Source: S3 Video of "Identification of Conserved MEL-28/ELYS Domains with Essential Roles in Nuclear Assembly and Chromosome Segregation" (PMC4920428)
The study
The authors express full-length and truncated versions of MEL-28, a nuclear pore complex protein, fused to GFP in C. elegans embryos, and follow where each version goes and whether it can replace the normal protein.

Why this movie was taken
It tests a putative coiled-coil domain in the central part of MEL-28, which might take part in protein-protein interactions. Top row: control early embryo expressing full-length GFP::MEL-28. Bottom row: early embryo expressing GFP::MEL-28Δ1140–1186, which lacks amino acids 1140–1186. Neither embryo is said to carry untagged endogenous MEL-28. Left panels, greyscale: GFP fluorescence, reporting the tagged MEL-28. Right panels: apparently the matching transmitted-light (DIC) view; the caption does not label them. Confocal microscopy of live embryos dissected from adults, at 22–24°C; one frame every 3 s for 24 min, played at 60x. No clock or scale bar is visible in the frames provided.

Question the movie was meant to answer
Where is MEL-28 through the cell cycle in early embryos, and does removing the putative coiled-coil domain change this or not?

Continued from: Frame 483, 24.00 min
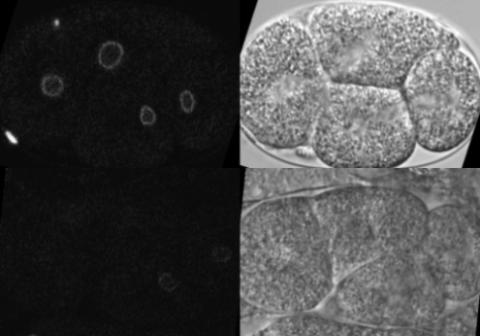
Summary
MEL-28 cycles between nuclear envelope and chromosomes, and both embryos complete two rounds of this cycle as one cell becomes four. In each zygote, tagged MEL-28 moves from the joined pronuclei onto the metaphase plate (about 0.7–1.5 min), stays on separating sisters (from 2.3–2.5 min), and outlines new nuclei by about 4.3 min as AB and P1 form. The rims then widen through interphase, consistent with pore rebuilding and import-driven growth, which GFP does not show directly. In prophase MEL-28 leaves the rim for the nuclear interior and chromosomes while the nucleus is still round and full-sized. This is clearest in P1, at about 16 min in both embryos, some 5 min before anaphase. AB reaches anaphase near 16.9 min in the mutant and 18.6 min in the control; P1 does so near 21.2 min in both. AB spindles skew, and cytokinesis produces presumed ABa, ABp, EMS and P2, with rims on both P1 daughters by 24 min. Several temporary disappearances, especially of the dim mutant signal, are best explained by focus drift.

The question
The movie answers the question partly: localization looks qualitatively unchanged without residues 1140–1186. Full-length MEL-28 marks interphase rims (8.91 min), leaves P1's rim (about 16.2 min), and marks metaphase plates (20.22 min), separating chromosomes (21.31 min) and reforming nuclei (24.00 min). MEL-28Δ1140–1186 does the same: a P1 rim at 8.91 min, loss of that rim by about 15.7–16.2 min, prometaphase chromosomes in AB at 16.18 min, two faces of the plate at 2.0–2.3 and about 21.1 min, separating chromosomes at 17.28 and 21.31 min, and new P1-daughter rims at 24.00 min. The deletion is therefore not visibly required for targeting or prophase release. One dim, drifting embryo cannot exclude weaker binding or slower exchange, and any endogenous MEL-28 could assist, so function remains untested here.

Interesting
1. AB leads P1 into anaphase by about 4.4 min in the mutant but 2.7 min in the control and about 3.1 min in another full-length embryo of this study. The zygotes' anaphases (2.3 min) and P1's (21.2 min) coincide, so the difference lies in an earlier AB. Altered cell-cycle control, cell size (known to contribute to this asynchrony, PMC7972452) or mounting could cause it. The timing difference is clear, but its cause is unknown with one embryo each. Many embryos carrying a histone marker should be timed, with *chk-1* RNAi to test the replication checkpoint's contribution.

2. Control P1 gains internal MEL-28 strands as its rim fades (about 15.3–16.2 min) without the nucleus shrinking, and mutant P1's rim fades similarly. MEL-28 probably moves to chromosomes before the envelope breaks down, as reported for zygotes, where it leaves the envelope for kinetochores early in prophase (PMC10355831). I am fairly confident, since an off-centre plane would have narrowed the nucleus. Z-stacks with histone, kinetochore and membrane markers, plus CENP-A depletion, would test this.

3. MEL-28 haze surrounds the control's metaphase plates and fades by anaphase, from about 20% to 6% of plate brightness in the zygote. In the mutant zygote it is only 2–4%, although its plate is about 60–70% as bright, so dimness alone does not account for it; in P1 the gap is smaller (8% against 15%). The truncated protein might be poorly held in a spindle or nuclear-remnant pool. Focus, imaging settings or display scaling could also matter, so confidence is low. Expression-matched quantification with tubulin and membrane markers would separate these possibilities.

